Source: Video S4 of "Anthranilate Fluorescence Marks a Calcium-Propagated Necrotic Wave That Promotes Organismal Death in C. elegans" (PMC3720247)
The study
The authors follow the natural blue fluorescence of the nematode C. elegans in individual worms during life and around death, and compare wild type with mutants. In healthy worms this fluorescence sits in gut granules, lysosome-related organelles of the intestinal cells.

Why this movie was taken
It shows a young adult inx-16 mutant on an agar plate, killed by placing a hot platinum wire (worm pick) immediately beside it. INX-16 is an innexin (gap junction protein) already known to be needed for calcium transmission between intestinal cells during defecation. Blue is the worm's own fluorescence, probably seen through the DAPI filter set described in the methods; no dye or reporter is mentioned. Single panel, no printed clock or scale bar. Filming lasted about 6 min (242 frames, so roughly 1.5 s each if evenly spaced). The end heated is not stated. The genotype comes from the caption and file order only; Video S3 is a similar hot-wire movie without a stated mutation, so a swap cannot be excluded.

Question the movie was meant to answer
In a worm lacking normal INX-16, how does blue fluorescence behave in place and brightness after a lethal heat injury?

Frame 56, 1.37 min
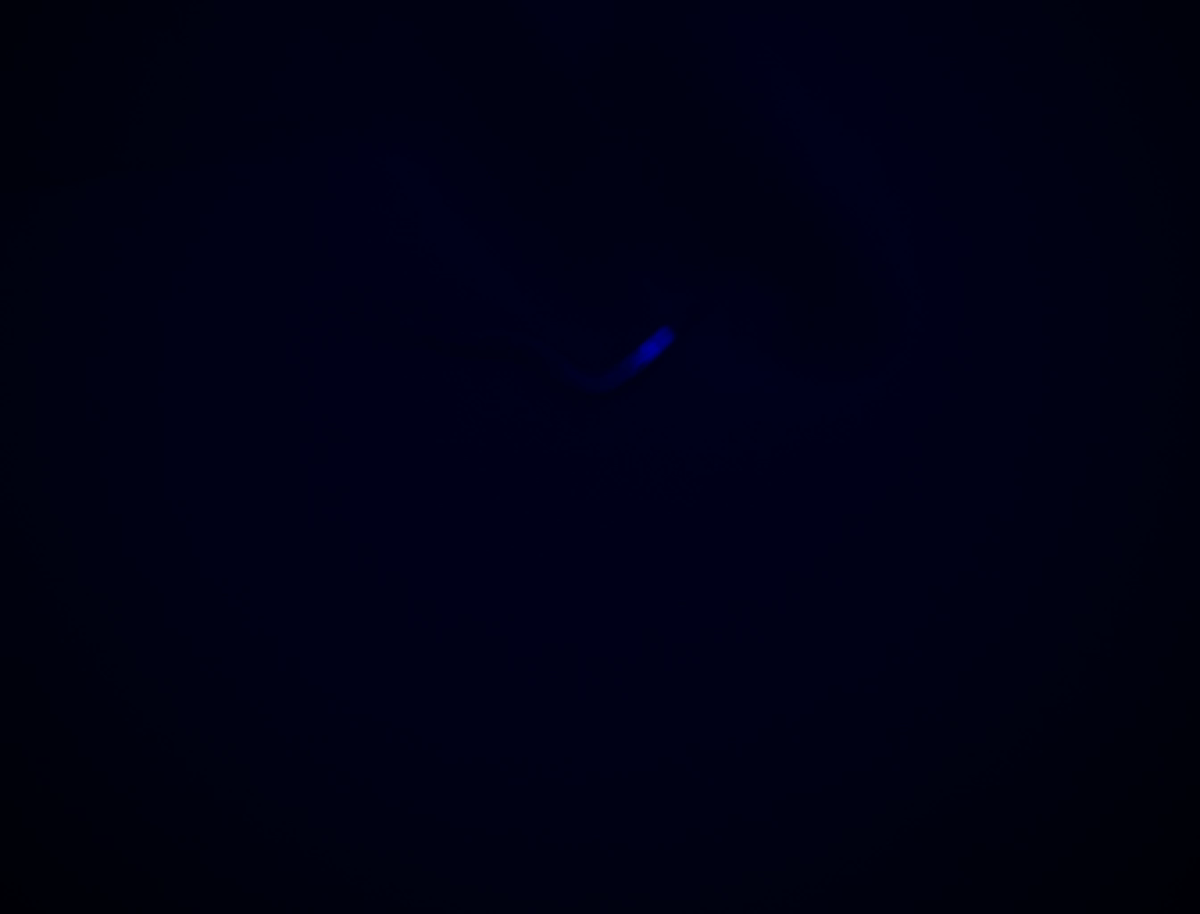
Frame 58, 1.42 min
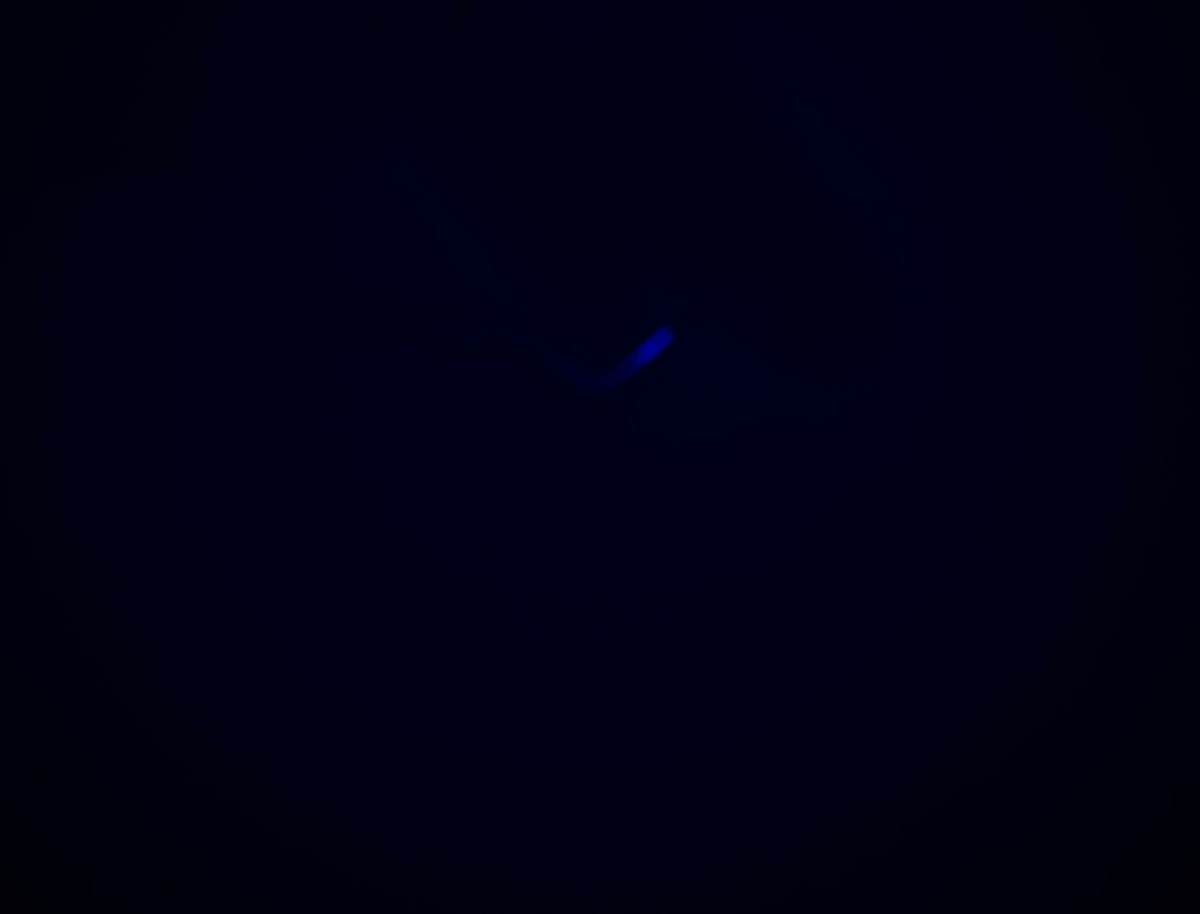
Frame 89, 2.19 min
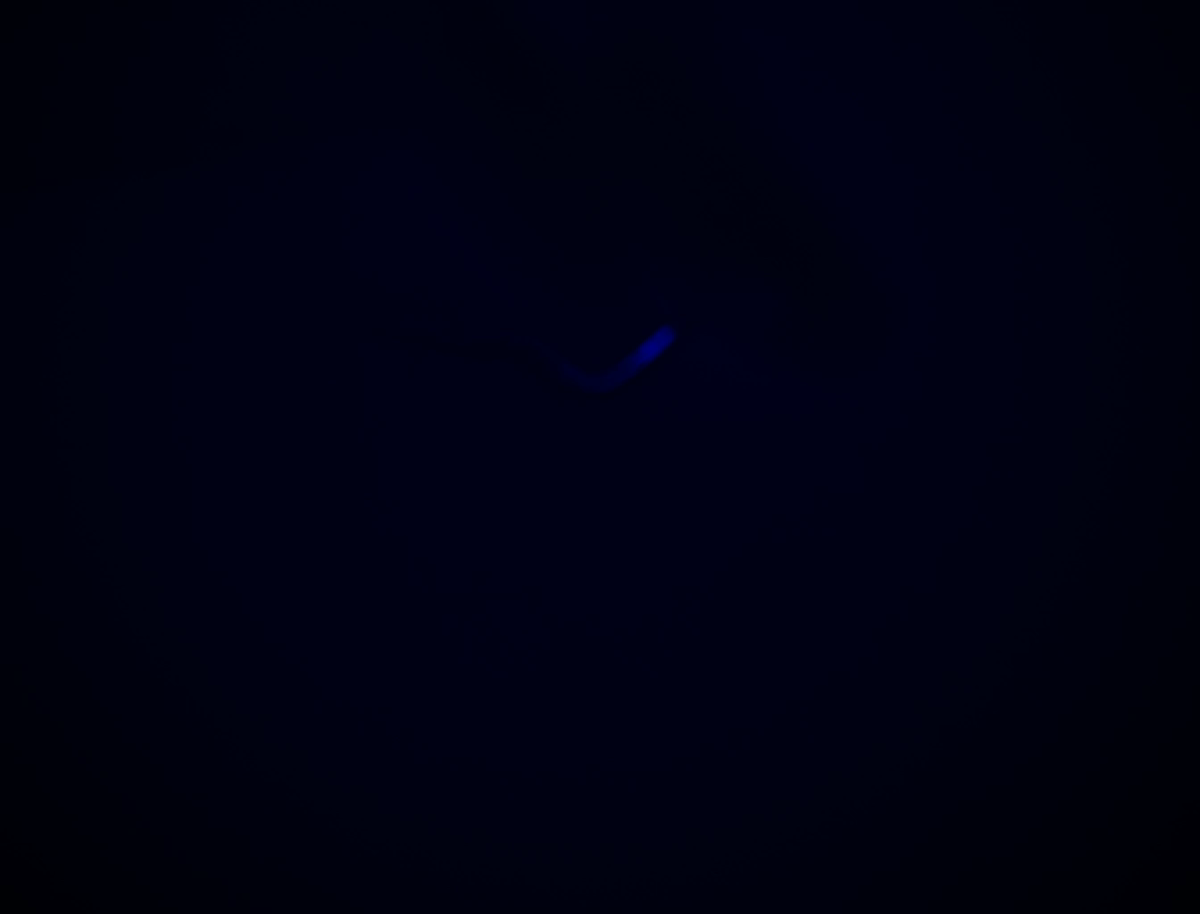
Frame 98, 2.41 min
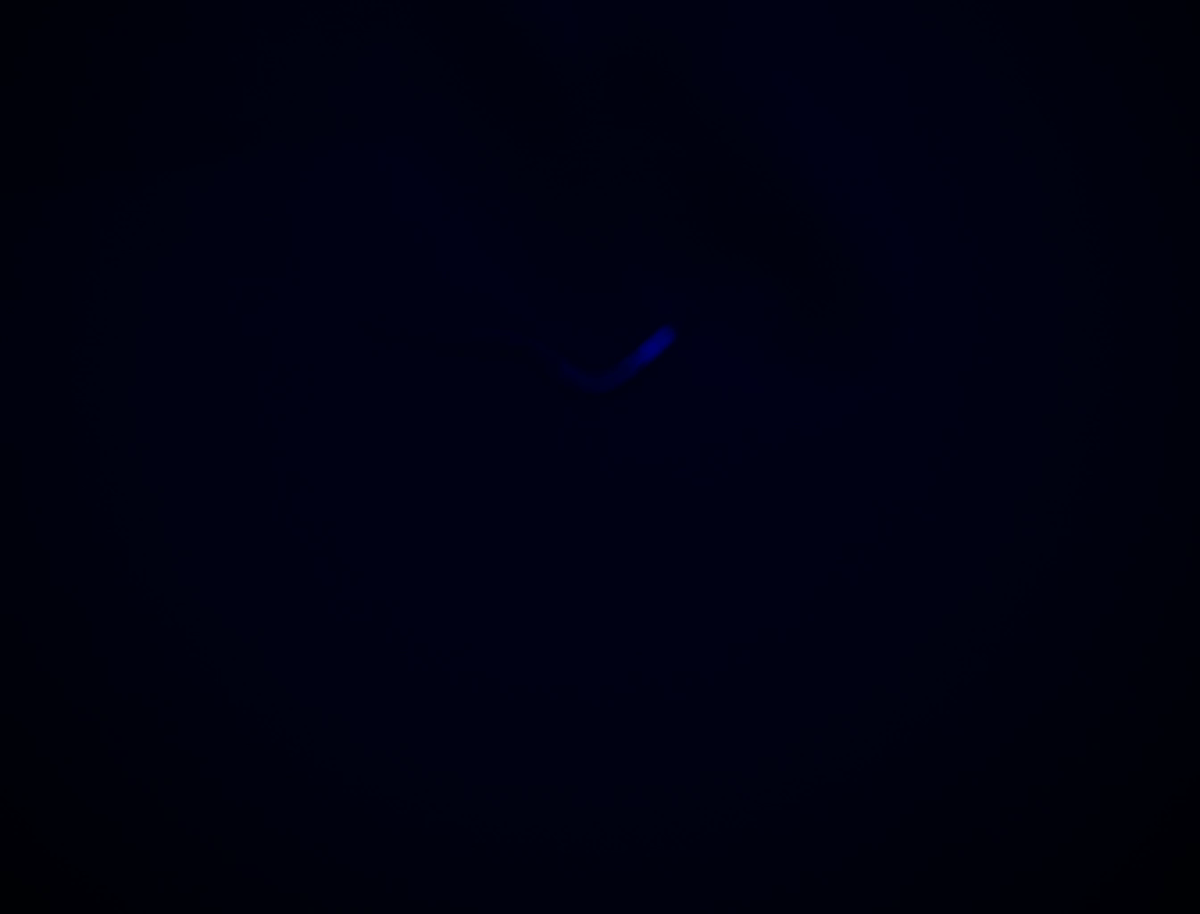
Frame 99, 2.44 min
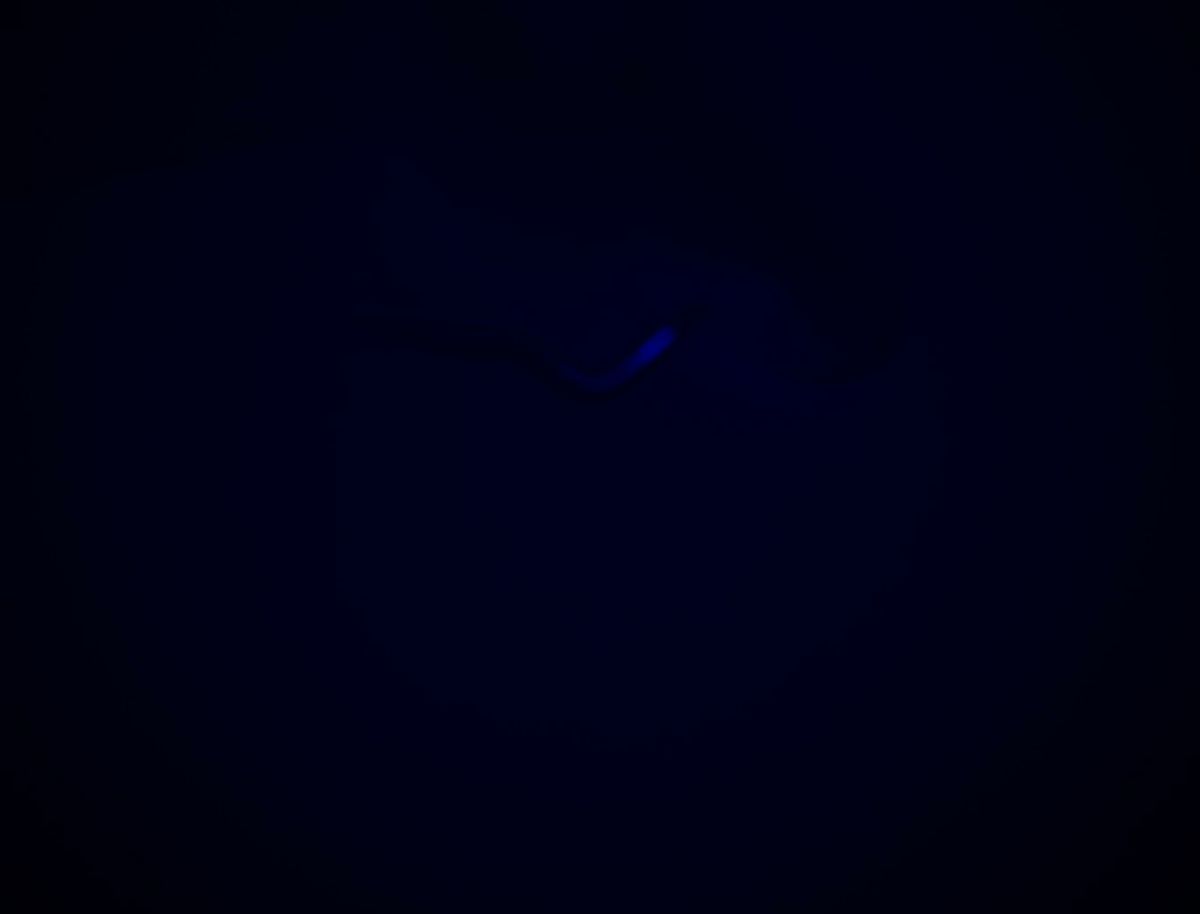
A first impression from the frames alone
Recruited gut brightens as a block behind a fixed edge, with a late surge. Seen: after about 1.4 min the far edge hardly moves, but the gut behind it keeps brightening along its whole length to the end, with the clearest gain at about 3.9-4.7 min. The part past the bend gains at least as much as the part beside the source, while the agar dims. In that late interval the summed gain exceeds the core's loss (notes: nearly threefold). Known: gut granules are acidic and hold a blue fluorophore that is quenched inside. Inference: spread and granule failure may be two separable steps. An early, brief signal would commit a fixed set of cells, and each cell's granules would then fail on a slow, cell-intrinsic schedule with no further relay. Loss of INX-16 might limit how many cells are committed without stopping failure inside them. Fluorophore that brightens on leaving the core and mixes quickly inside the recruited cells is an alternative.

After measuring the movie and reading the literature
Dying gut segment brightens behind a stalled edge
In one heat-killed worm lacking a gut gap-junction protein, the blue death glow spread a short way and stopped at a sharp edge, yet the gut behind that edge kept brightening, and faster after about 3 to 4 minutes; why it did so cannot be told from this film.

The cause could not be tested: there is one inx-16 worm, with no cell-border, calcium or granule marker. What follows is what one worm shows.

Gut cells of C. elegans hold a blue fluorophore in acidic granules and release it as they die; the paper argues that INX-16 passes the death signal onward. In this mutant the heated segment is bright from the start, a faint glow extends along the adjoining gut, and its border settles, 93 px along the path at 1.2 min and 87 px from 3.5 min on. It therefore stops later than first reported. Behind it brightening continues. Agar subtraction exaggerates the rise, because the agar fades, but the raw signal past the bend also climbs from about 31 to 43 while gut beyond the border fades. That part is secure.

The late surge is an upturn, lasting to about 5.4 min. Its gain is not equal everywhere: 5.6 units far from the source, 7.5 nearer. It is twofold, not threefold, relative to the core's loss, and most of that loss is general dimming. Onset is not simultaneous: in all 12 fits the stretch at s 132-140 precedes s 92-108. Yet in the same fits s=148, nearer the core, lags s=140. Neither a common intrinsic clock nor an orderly wave is established.

Could the glow simply have flowed from the core? Single-rate diffusion from the core yields no upturn and ends a third too low. If the source is placed within the first recruited ring it nearly matches final brightness, again without the upturn. A dim gap between core and ring, which had looked like evidence for local release, lies at a narrowing of the gut and proves little. Local release remains favoured, at about even odds overall.

Movie S3, the wild type by Fig 6B, also has slow and steep phases, with upturn estimates mostly 2.6-3.6 min depending on place and fit window. The upturn is not unique to the mutant (1 of 1 comparison); the halted edge is.

The paper's six-minute inx-16 panel is this worm, its recruited gut visible. Fig S14 shows block-like release with sharp borders in another inx-16 worm killed chemically. The text reports only failure to spread, and Fig S13A plots a shrinking lit length, against this worm's lengthening one. What is left as new is a time course in one animal. Partly supported: continued brightening behind a stalled edge, yes; early commitment without further relay, not shown.

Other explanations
Exclusive shares with the 50% above.
1) Fluorophore moving from core or first ring through remaining coupling and brightening on leaving granules: 25%. For: gain falls with distance; amplitudes fit if the source is at s=166. Against: no upturn in any diffusion run; dimming-scaled core falls only from 95k to 88k. A changing permeability was not modelled.
2) A second, slower relay of the death signal inside the reached gut, by INX-16-independent coupling: 15%. For: s 132-140 before s 92-108. Against: s=148 late; edge static after 3.5 min.
3) Filming light breaks granules: 5%. PMC12610399 reports bluing of dauer intestine under continuous DAPI light. Against: gut beyond the edge under the same light does not rise.
4) Dimming, gamma or compression as the whole cause: 5%. Agar subtraction adds about 3 units; raw signal rises regardless.
S3/S4 swap rejected: Fig 6B inx-16 panels match this worm's posture and pattern.

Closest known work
PMC3720247 (opened), nearest: Fig 6B is this worm and Fig S14 shows block-like release in inx-16. New here is only the time course: a stationary edge from about 3.5 min with an upturn behind it, in 1 worm. PMC5863043 (opened by search terms): muscle contraction precedes and may trigger intestinal necrosis; no inx-16 heat kinetics in the passages returned. PMC3735983 (opened by terms): review restating INX-16-dependent spread and dequenching. PMC12610399 (opened by terms): light-evoked granule flash, different stimulus. PMC6718543 (opened by terms): population assay, no spatial analysis in passages returned. Peters 2007 (inx-16 calcium waves): not found by search, not read.

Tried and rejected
Exposure change; drift; compression step at 157; agar subtraction as sole cause; simultaneous onset; strict near-to-far onset (s=148 breaks it); upturn unique to mutant (S3 has it); core loss as measure of transfer (mostly dimming); dim gap near s=176 as proof against flow from the core (it is a narrowing). S3 upturn 2.6-3.6 min, window-dependent at mid-gut and without clear order by distance; noisy tracking, assumes 284 frames in 6 min; one S3 bin gave 4.0.

